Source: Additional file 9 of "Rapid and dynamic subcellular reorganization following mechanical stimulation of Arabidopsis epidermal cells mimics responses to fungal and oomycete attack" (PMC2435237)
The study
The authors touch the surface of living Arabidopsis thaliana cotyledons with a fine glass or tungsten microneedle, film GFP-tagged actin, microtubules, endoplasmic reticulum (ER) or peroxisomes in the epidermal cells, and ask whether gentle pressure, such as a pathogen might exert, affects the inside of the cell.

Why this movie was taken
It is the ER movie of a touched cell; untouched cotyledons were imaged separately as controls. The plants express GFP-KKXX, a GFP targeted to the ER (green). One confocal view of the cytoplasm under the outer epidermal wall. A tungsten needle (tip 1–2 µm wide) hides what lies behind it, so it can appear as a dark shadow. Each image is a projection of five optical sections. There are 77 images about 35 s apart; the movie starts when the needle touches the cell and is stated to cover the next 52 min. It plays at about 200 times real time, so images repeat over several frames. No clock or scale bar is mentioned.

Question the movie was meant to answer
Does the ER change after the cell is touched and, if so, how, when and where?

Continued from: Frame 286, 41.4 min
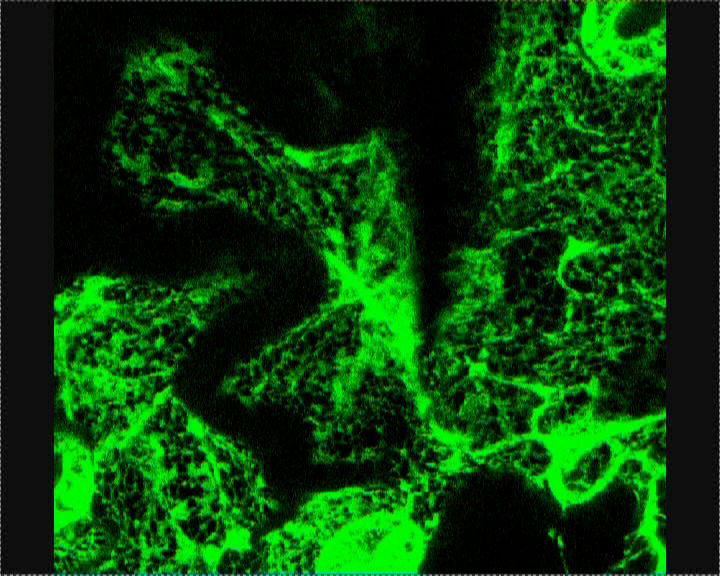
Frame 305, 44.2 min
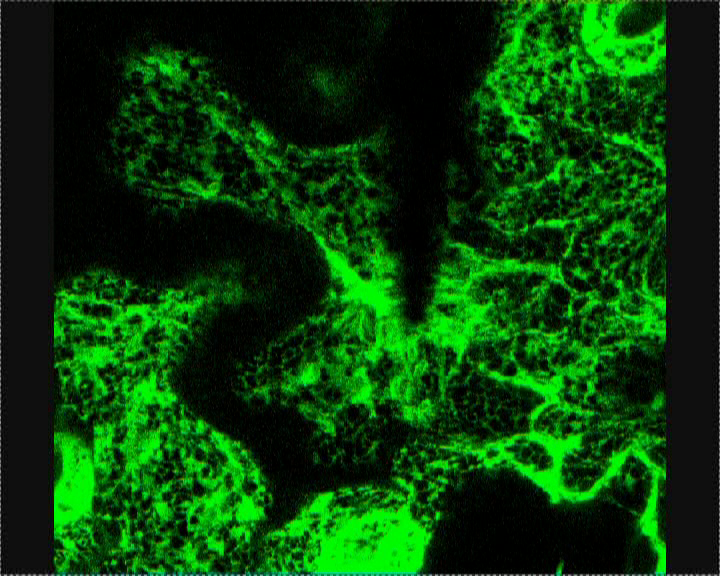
The touched cell has ER on both flanks of the contact again, bridged beneath the tip, as the needle moves back toward its earlier position. By 42.3 min the cable toward the lower margin has frayed into fine strands, while ER begins to gather on the flank away from the far lobe. That flank becomes a dense, streaked patch by 43.3 min. Thick strands splay from the opposite core into the lower lobe at 43.7 min, and by 44.2 min ER bridges the flanks under the tip. Dense ER around the tip recovers from about a third of the area to nearly two thirds. Part of this is the needle returning to ER it had left; the new flank patch and the bridge are real rearrangements, probably capture on actin bundles at the contact. Whether the cable's ER fed the patch cannot be seen.

ER along the shaft and upper cell edge fades as the needle's shadow widens, so its appearance at 41.4 min was probably largely unmasking.

The winding strand's thick mass thins sharply by 42.3 min, supporting a mobile cytoplasmic pool. The neighbour's ER keeps rearranging without a lasting focus.

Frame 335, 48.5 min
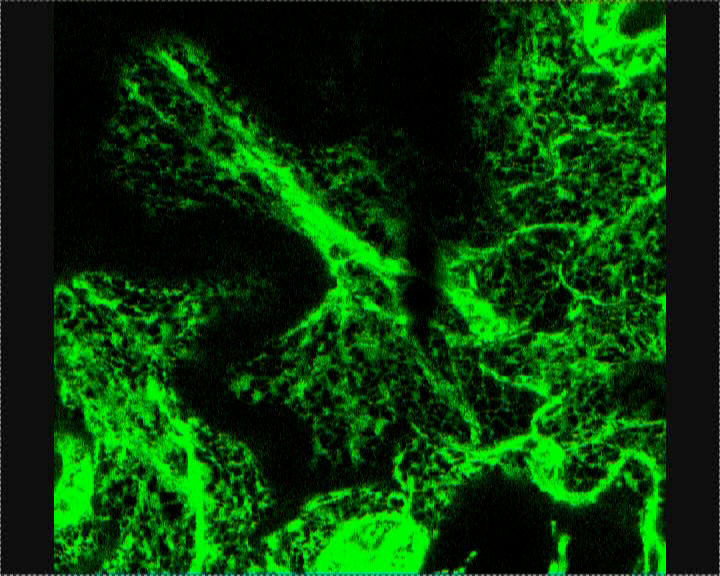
The touched cell loses most of the dense ER at its contact, and much of its ER aligns into a cable through the far lobe. At 44.9 min the bridge under the tip opens into a loop. It breaks up while the neck core shrinks, and by 47.8 min mostly mesh and diffuse ER surround the tip. Dense ER fills nearly two thirds of the area around the tip at 44.2 min but less than a quarter at 48.5 min, even allowing for overall dimming. This is the weakest focus since the first minutes, so capture is not constant. The needle's shadow creeps toward the lower lobe's margin again, so a moving contact may contribute.

Meanwhile, scattered far-lobe strands straighten by 47.1 min and thicken into a cable reaching the needle by 48.5 min. A thinner strand continues on roughly the same line from the tip to the lower margin. Probably actin bundles now run past or through the contact, carrying ER either way; membrane leaving the focus could feed the cable, but this is unproven.

A dense patch reappears on the opposite flank at 48.5 min, set back from the tip. The untouched neighbour also builds a thick strand from 47.1 min, so bundling itself remains ordinary behaviour.

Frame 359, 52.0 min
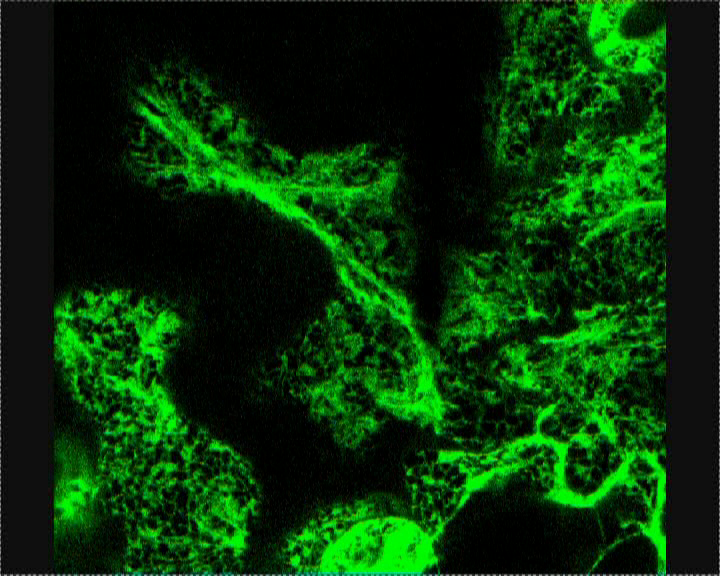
The touched cell only partly regathers ER near its contact, then lets it loosen again. By 49.7 min the far-lobe cable frays and dense ER lies on both flanks of the needle; by 50.3 min it cups one side of the tip, but mesh lies directly beneath. Even allowing for overall dimming, dense ER fills under a third of the area around the tip, against about three quarters through most of 6 to 39 min. The earlier focus is therefore not restored, and the cell's hold on ER at this contact has weakened, perhaps partly because the needle has slid toward the lower lobe. Both flanks then thin, and by 51.4 min strands cross in the neck while a shorter cable still points at the needle.

At 52.0 min a long cable curves past the tip and ends in a dense patch at the lower lobe's margin. Streaming could move ER this fast, but cell outlines, the untouched neighbour, the guard cell and the needle's shadow all change together, so this last step is not secure evidence of release. The neighbour's strands had again met at the margin indentation seen at 38.5 min, by 49.2 and 50.5 min.

Across the movie, dense ER at the tip from about 5 to 39 min, despite constant remodelling elsewhere, best supports a local touch response. It then fades unevenly; its actin basis remains inferred.

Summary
The ER of a pavement cell is a continuous membrane network in the thin cytoplasm under the outer wall. In plant cells generally, actin and myosin remodel it constantly (PMC4033215). At contact (0.0 min) the touched cell had mesh, sheet-like patches and strands, with no bright focus at the needle. ER gathered beside the tip by 2.9 min and formed a dense mass beneath it by 5.4 min. Dense ER then filled about two thirds or more of the area around the tip until about 39 min, while its shape kept changing: a core at 17.3 min, a fan of strands at 26.4 min, a V at 37.8 min. From 39 min the focus weakened as the needle slid toward the lower lobe. It partly recovered at 44.2 min, had largely gone by 48.5 min and only partly regathered at 50.3 min. At 52.0 min a long cable curved past the tip, though contact or focal plane may have shifted. Probably actin bundles converging on the contact captured ER; neither actin nor direction of transport was visible in this cell.

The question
Yes: ER accumulates at the contact within about 3 to 5 minutes and stays there for over half an hour, then fades unevenly. Comparing 0.0 with 5.4, 17.3, 38.5 and 48.5 min shows this best. Other parts of the touched cell that were checked became as dense for at most a minute or two. The untouched neighbour was broadly dense from the start and formed no needle-like focus. The answer is clear for local, early reorganisation in this cell, but only partial for cause: there is no pre-touch period, only one cell is touched, and pressed cortex or pooled cytoplasm could add signal. In the study's companion movies, actin forms a lasting bright patch under the needle and peroxisomes cluster there, which fits either ER capture or a wider gathering of cytoplasm. Saturation prevents measuring ER amount, and 52.0 min does not securely show release.

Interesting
First, when the needle slides between 34.3 and 41.4 min the densest ER stays behind, and it surrounds the tip again when the needle moves back by 44.2 min. ER may be held by something built at the first contact that takes minutes to rebuild. I am fairly sure of the displacement, unsure of the cause, since capture may also be waning. Test: film ER with actin under a force-controlled needle, holding it still, stepping it sideways, or adding latrunculin.

Second, a far-lobe cable straightens from 47.1 min as the focus fades, and passes the tip at 52.0 min. ER may be leaving along streaming tracks. Confidence is low, because the view shifts. Test: photoactivate ER at the tip and follow it, with longer filming and needle withdrawal.

Third, strands in the untouched neighbour converge on one margin indentation at 38.5 min, fade over about three minutes, and meet there again at 49.2 and 50.5 min. Wall stress, which modelling puts higher in indenting, neck-like regions (PMC3985187), may guide bundles there, or the touch may be felt next door. The recurrence is clear, the cause is not. Test: map convergence sites in many untouched cells and neighbours of touched cells.

